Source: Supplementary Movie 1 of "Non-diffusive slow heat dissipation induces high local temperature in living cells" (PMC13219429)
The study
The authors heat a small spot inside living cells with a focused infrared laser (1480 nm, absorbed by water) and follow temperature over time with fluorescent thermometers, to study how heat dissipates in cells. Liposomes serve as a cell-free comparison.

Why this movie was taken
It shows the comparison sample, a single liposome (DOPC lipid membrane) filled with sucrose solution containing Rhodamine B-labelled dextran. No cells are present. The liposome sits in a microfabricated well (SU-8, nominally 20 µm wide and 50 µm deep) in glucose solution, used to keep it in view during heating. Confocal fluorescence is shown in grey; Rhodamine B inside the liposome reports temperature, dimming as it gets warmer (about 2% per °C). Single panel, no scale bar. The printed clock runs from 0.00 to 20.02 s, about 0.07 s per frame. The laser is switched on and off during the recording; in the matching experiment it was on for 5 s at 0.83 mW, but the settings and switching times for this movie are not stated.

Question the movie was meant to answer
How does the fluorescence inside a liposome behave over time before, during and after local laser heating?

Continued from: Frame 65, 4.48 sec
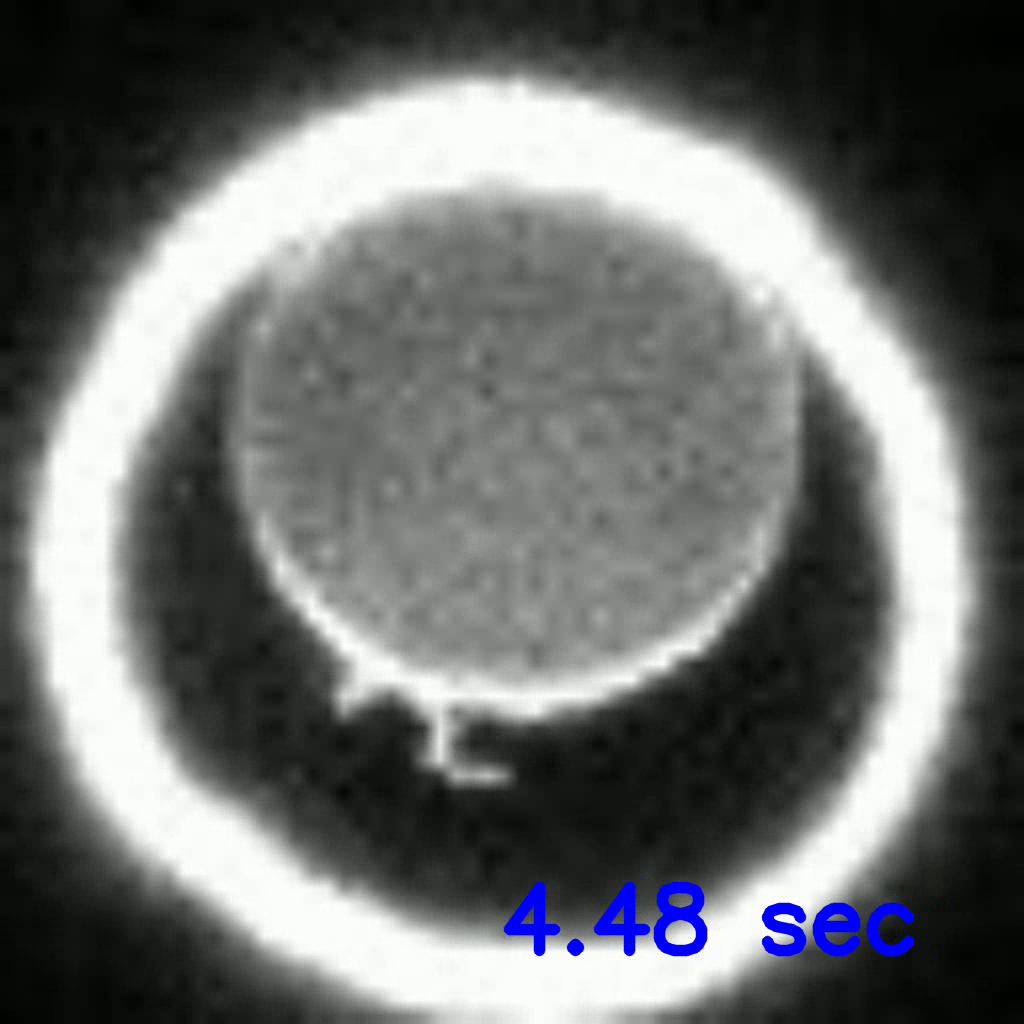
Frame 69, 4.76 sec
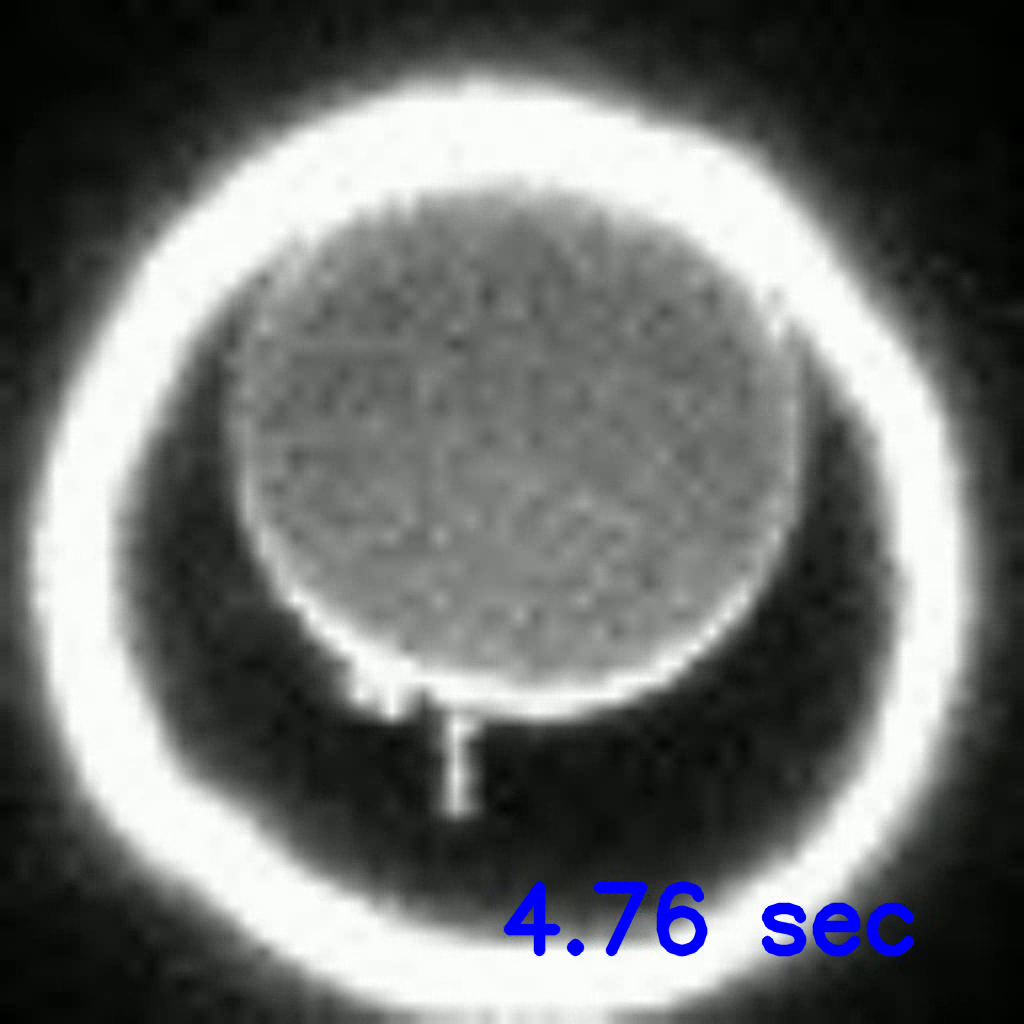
The lumen stays warm, so the laser is still on: Rhodamine B remains about 7% below its starting brightness from 4.55 to 4.76 s, an average rise of roughly 3.5 °C. Nearly all the fall came in the first frame, with only a few tenths of a degree added since. Heat supplied by the beam is therefore already almost balanced by conduction into the glucose, the well and the glass. The flank between the outlying patch and the wall contact stays darkest, about 11% down against about 5% on the far side, so a steady temperature gradient crosses the liposome.

In this warmed solution the tubule straightens out of its L in under 0.3 s. Its sideways arm draws in to a bright, blunt tip by 4.62 s, the tip swings outward with a gap in the stalk at 4.69 s, and by 4.76 s the tube points straight into the glucose, nearly 3 µm long. The L's two limbs added up to about that length, so the tube unfolds without clearly gaining or losing lipid. The gap closes within one frame, which fits a segment tilted out of focus better than a break. Similar unfolding occurred near 2 s without heating, so the laser need not have caused it.

The neighbouring bump shrinks, then broadens into two lobes, probably another folded tether turning through focus.

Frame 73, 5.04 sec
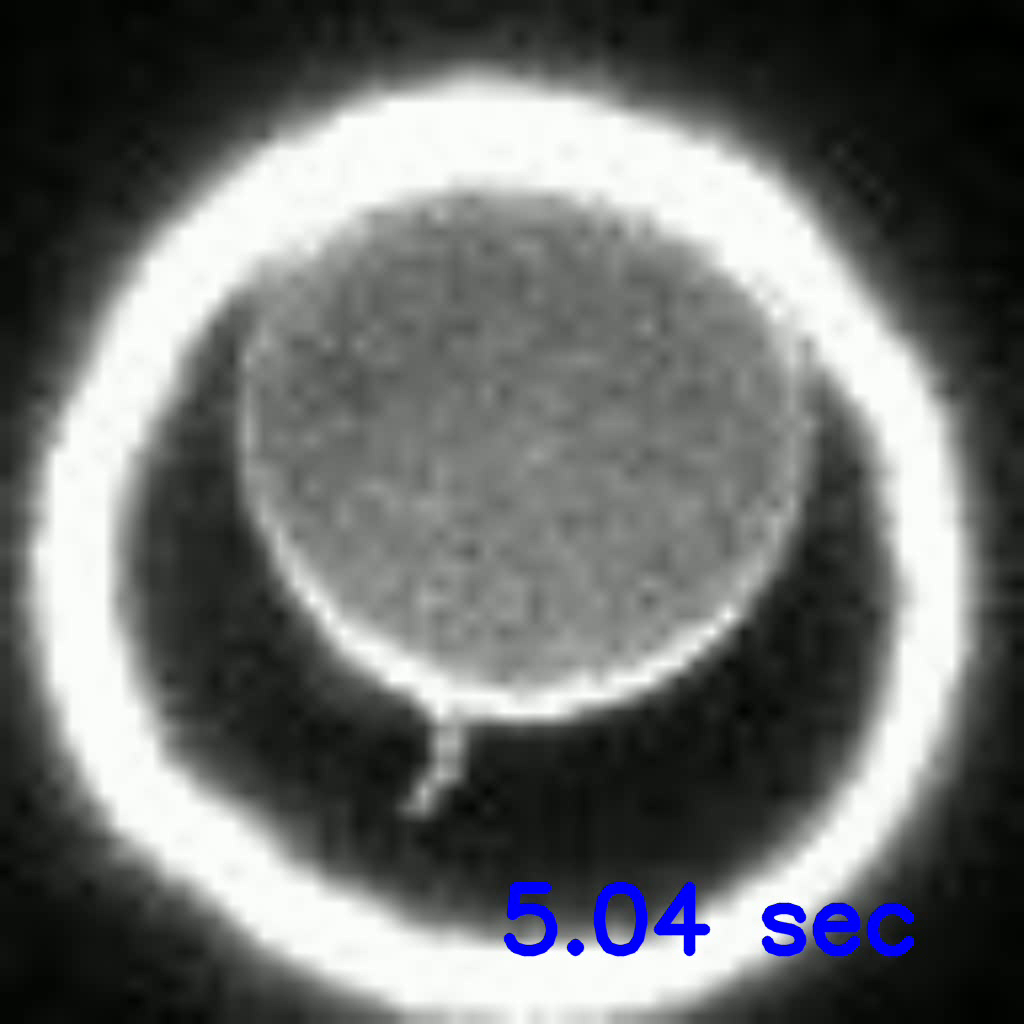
The lumen holds a nearly steady, raised temperature while the lipid tubule keeps flexing. Rhodamine B stays about 7% below baseline, with the darkest lumen still at the flank between the outlying patch and the wall contact. A plateau under continuous heating means that conduction carries heat away as fast as the laser supplies it.

From about 4.8 s the liposome's edge farthest from the hot flank begins to move outward by about a tenth of a micrometre, while the well stays put. The liposome may be shifting slightly away from the heat, its slack bilayer may be expanding, or a different level of it may be coming into the optical slice.

The tubule bends close to its base at 4.83 to 4.90 s, near its tip at 4.97 s, and roughly two-thirds of the way out at 5.04 s. A bend that relocates within one frame fits thermal fluctuation of a uniformly soft tube better than a fixed crease. Its contour stays near 3 µm and its foot remains joined to the rim, so mild warming neither pulls it in nor feeds it out.

The neighbouring two-lobed lipid piece blurs from 4.83 s and is gone by 5.04 s, more likely out of focus than absorbed.

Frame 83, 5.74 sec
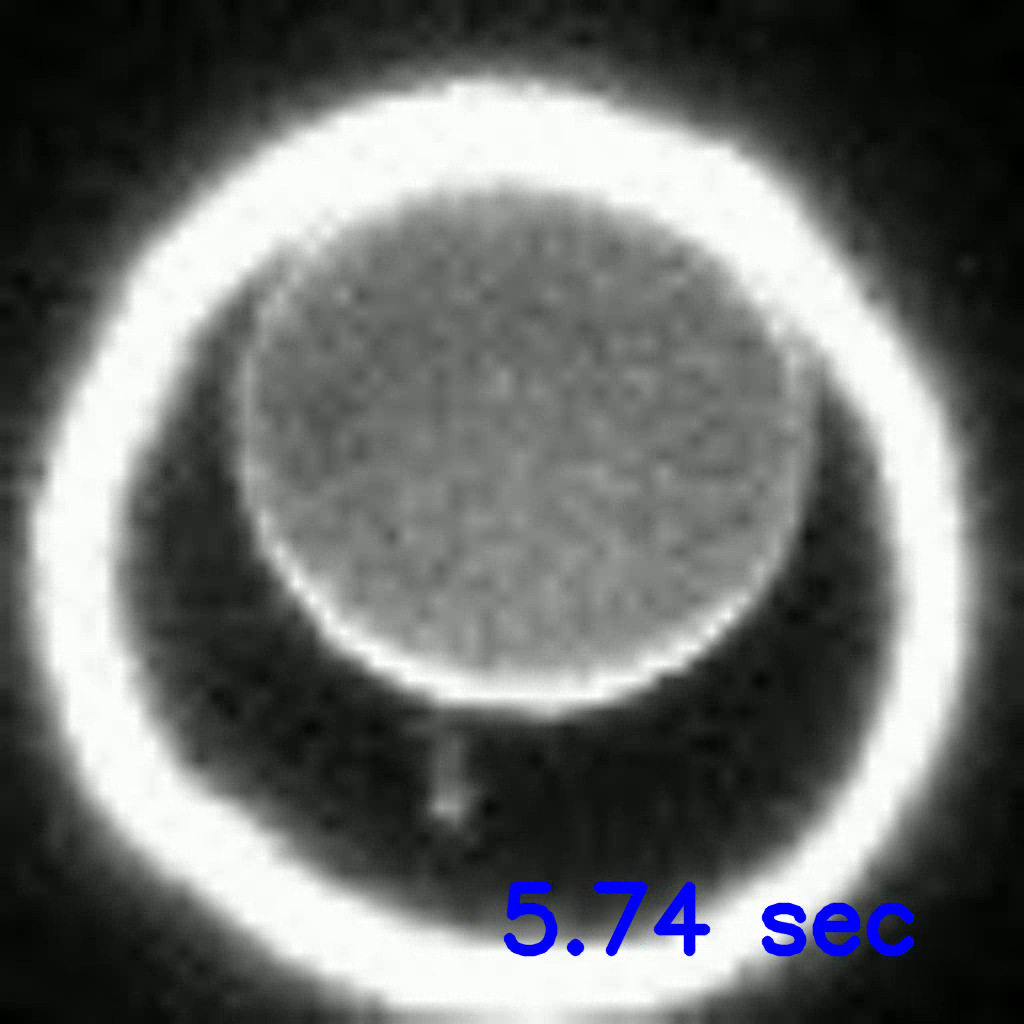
The lumen sits on a heating plateau: Rhodamine B stays about 7.5% below baseline through 5.74 s, roughly 4 °C warmer on average. The flank between the outlying patch and the wall contact is about 12% down and the far side about 6%, or roughly 6 °C against 3 °C. The gradient persists because conduction balances the beam without evening out the temperature around it.

The liposome's edge farthest from the heat now lies about 0.15 µm farther out than before heating, while the heated edge has not moved. DOPC vesicles are known to drift toward the cold at room temperature (PMC5512737), but bilayer expansion or a slightly different optical level would look similar.

The lipid tubule still reaches about 2.5 to 3 µm into the glucose, but its lower stalk drifts out of focus. It dims where it meets the rim at 5.25 s, the tube folds into a zigzag at 5.39 s, and from 5.53 s its tip is brighter than its stalk. The stalk has probably tilted above or below the optical slice. A faint stalk still leads to its old foot, which favours continuing attachment. This loss of focus follows the start of heating, so flow or a small liposome movement could contribute, but tethers also left focus before it.

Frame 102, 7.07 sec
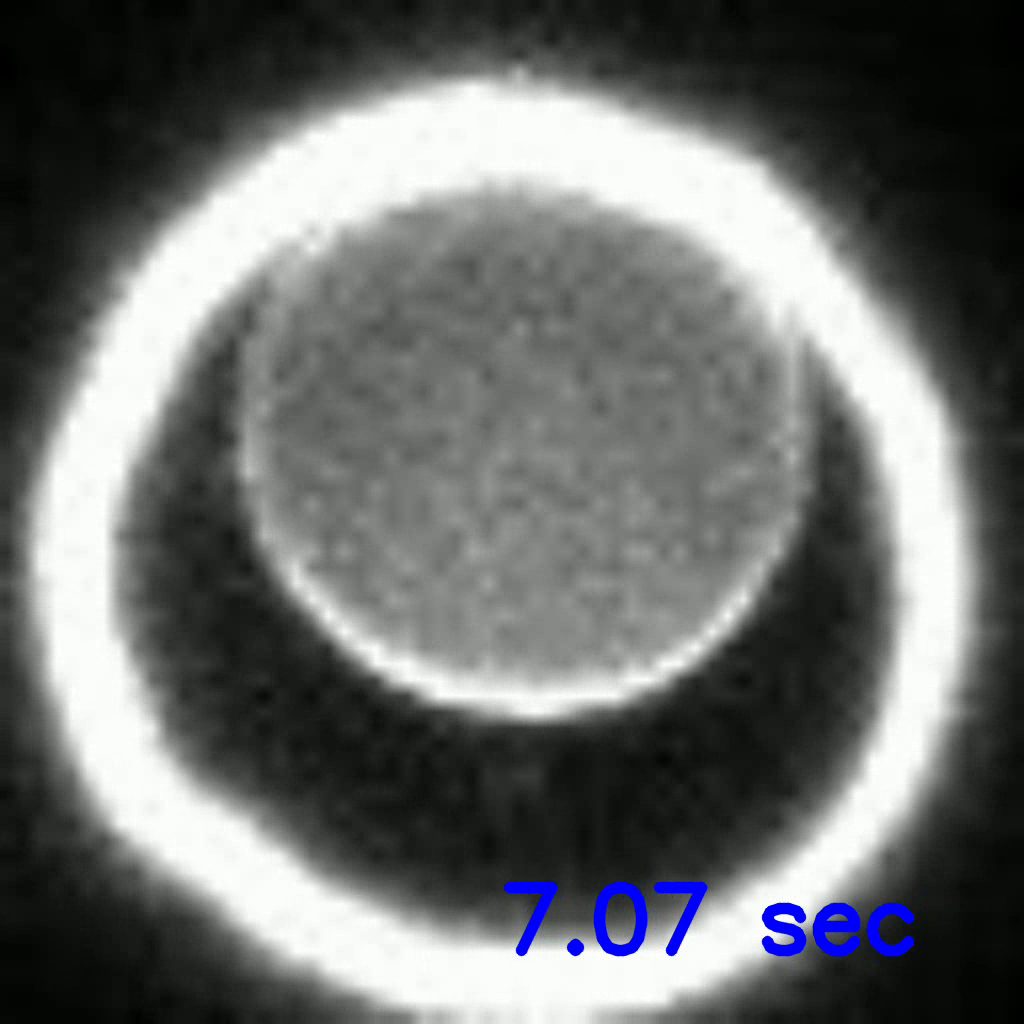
The lumen remains on its heating plateau while the lipid tubule sinks out of the optical slice. Rhodamine B stays about 7.5% below baseline from 5.74 to 7.07 s, without deepening, so the temperature is not building up. The same flank remains darkest, at about 12%. A steady depth over seconds also argues against bleaching or dye leaving the hot region, which would deepen with time.

The tubule's stalk is lost first, leaving a bright outer segment that straightens at 6.16 s. This almost disappears at 6.37 s, is back as a spot at 6.44 s, is almost gone again at 6.86 s and is a faint smudge at 7.07 s, having drifted roughly 1.5 µm sideways. Flickering in and out favours departure from focus over reabsorption into the bilayer, but with no stalk visible, detachment is harder to exclude.

A new small protrusion appears at 6.37 s on the heated flank, shifts almost 1 µm along the rim by 6.65 s, and fades by 7.07 s. Both pieces move in the same rotational sense, so the liposome may be turning slightly. Thermal rotation of a sphere this size should be only about a degree in that time, so independent tether motion or weak flow, possibly driven by the temperature gradient, is likelier.

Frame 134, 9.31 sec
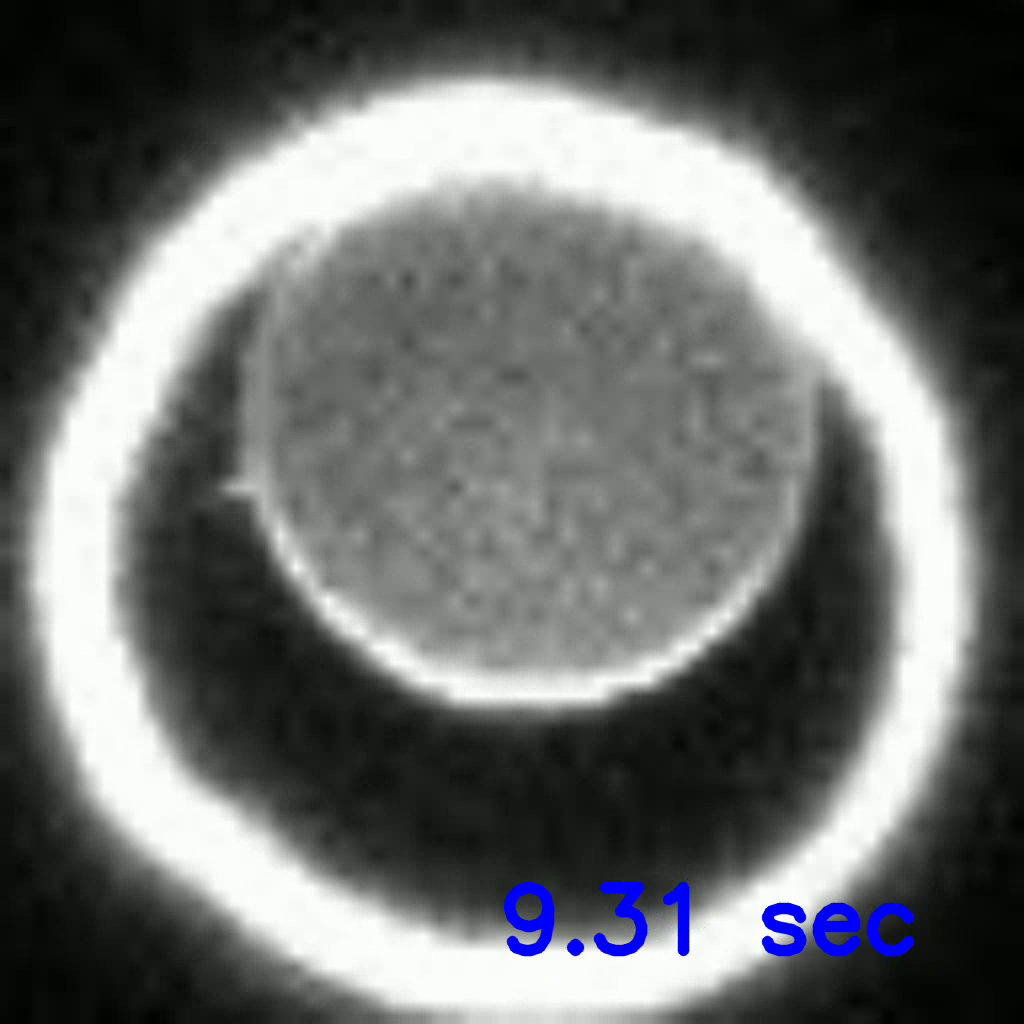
The lumen is still held warm at 9.31 s: Rhodamine B remains about 7.5% below its starting brightness, with the flank carrying the small protrusion about 11% down and the far side about 5%. The plateau has lasted nearly 5 s without deepening, so heat leaves as fast as it enters and neither the lumen nor the well is visibly storing more.

The slack lipid keeps passing through focus, with less of it in view than before heating. The main tubule's faint remnant lies about 2.5 µm from the rim at 7.42 s and 2 µm at 7.84 s, then is lost by 8.19 s. It never strays beyond the tube's 3 µm reach, which fits a tip still tethered out of focus. Nearby, a stub about 1 µm long appears by 7.98 s and shrinks to nothing by 9.10 s; it could be the same tubule or its neighbour.

The flank protrusion returns by 7.56 s, appears about 1 µm farther along the rim at 8.19 s, then stays near that position when visible. Its back-and-forth wandering argues against continuing rotation and favours independent tether motion.

From about 8.6 s the bilayer's far edge moves farther from the heated flank, to almost 0.3 µm beyond its unheated position, and the heated edge follows by about 0.1 µm. The liposome is therefore probably being nudged away from the heat, though its apparent width also grows slightly. It retains its dye.

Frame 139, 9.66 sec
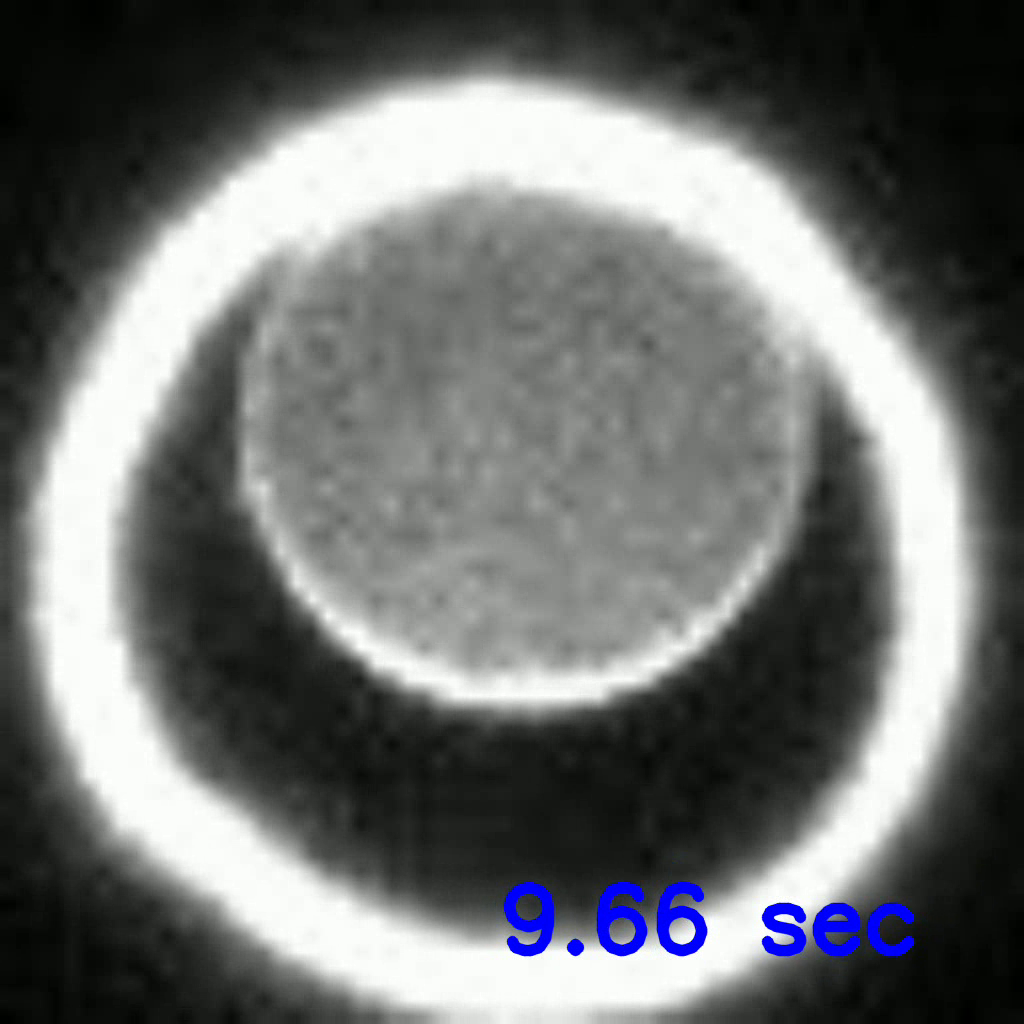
The lumen cools as the laser switches off between 9.38 and 9.45 s. Rhodamine B jumps from about 7% below baseline at 9.38 s to about 1% below at 9.45 s, and is fully back by 9.59 s. Cooled dye loses less excited energy without light, so this reports a fall of 3 to 4 °C on average. The heated flank, about 6 °C warmer at its peak, regains its brightness as quickly as the rest, so the gradient collapses together with the average warming.

More than four-fifths of the recovery fits inside one frame and the remainder into about 0.15 s, as expected when conduction empties a compartment of simple solution; the last part may be the surrounding glucose and well losing their own heat. Bleached or leaked dye would not return, and a focus shift would not erase a side-to-side gradient in one step. Heating lasted just under 5 s, matching the 5 s used in the related experiment.

The bilayer keeps its outline and dye, and its far edge begins to move back toward its earlier position. The flank protrusion shrinks to a faint bump, probably tilting out of focus.

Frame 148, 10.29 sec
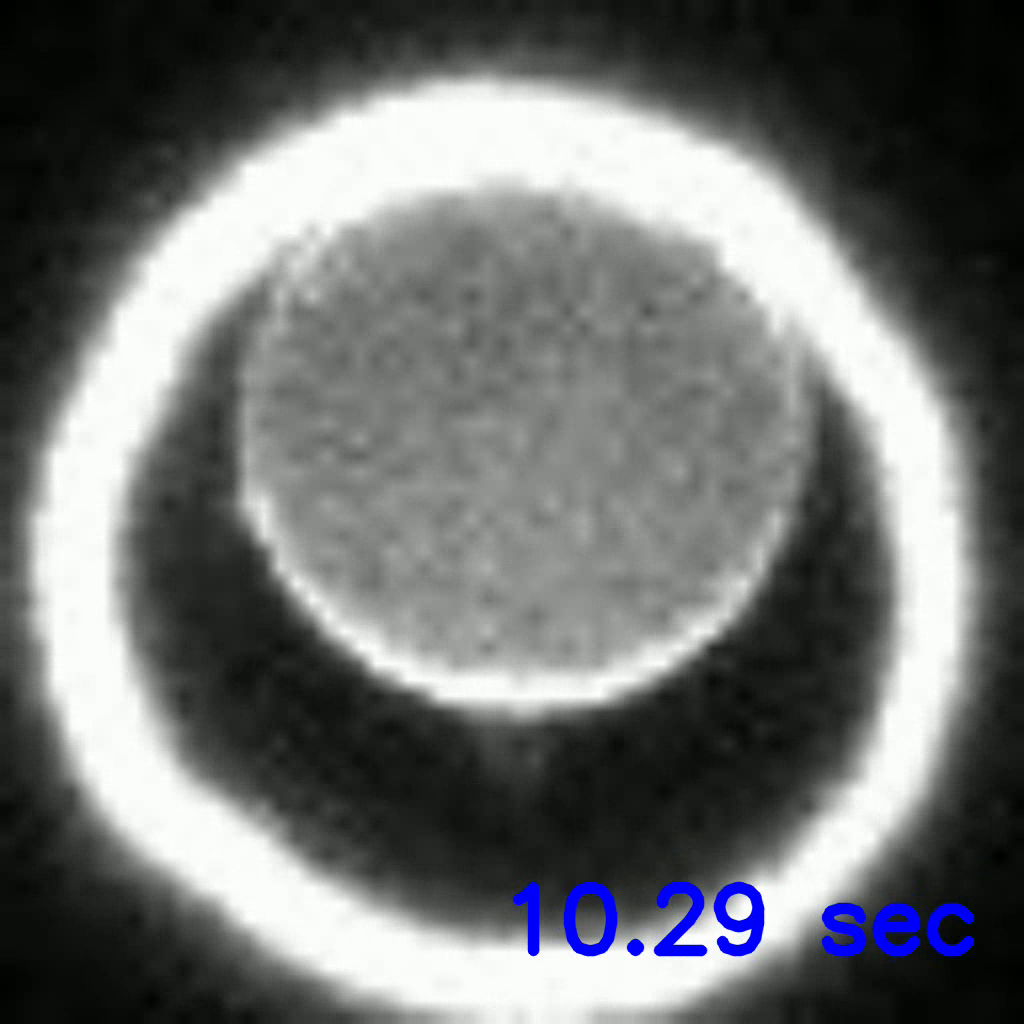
The lumen is back at its starting temperature: Rhodamine B stays flat from 9.66 to 10.29 s at, or a few tenths of a per cent above, its brightness before heating. Nothing of the side-to-side gradient remains. Any residual warmth is therefore well under half a degree, so conduction had cleared the heat within the first few frames.

The bilayer's far edge, which had moved away from the heated flank, has settled most of the way back by 10.29 s. Its return after switch-off ties that shift to the heating, whether through motion in the temperature gradient, membrane expansion or a change of optical level.

Slack lipid keeps moving at the surface. The flank protrusion, nearly gone at 9.66 s, is a bright bump again at 9.80 s and sinks back by 9.94 s at the same place on the rim, so it had tilted out of focus rather than merged. A faint strand appears beneath the liposome from about 10.08 s and by 10.29 s reaches roughly 2 µm from the rim. It is probably the main tubule or its neighbour re-entering focus, which modestly favours continued attachment.

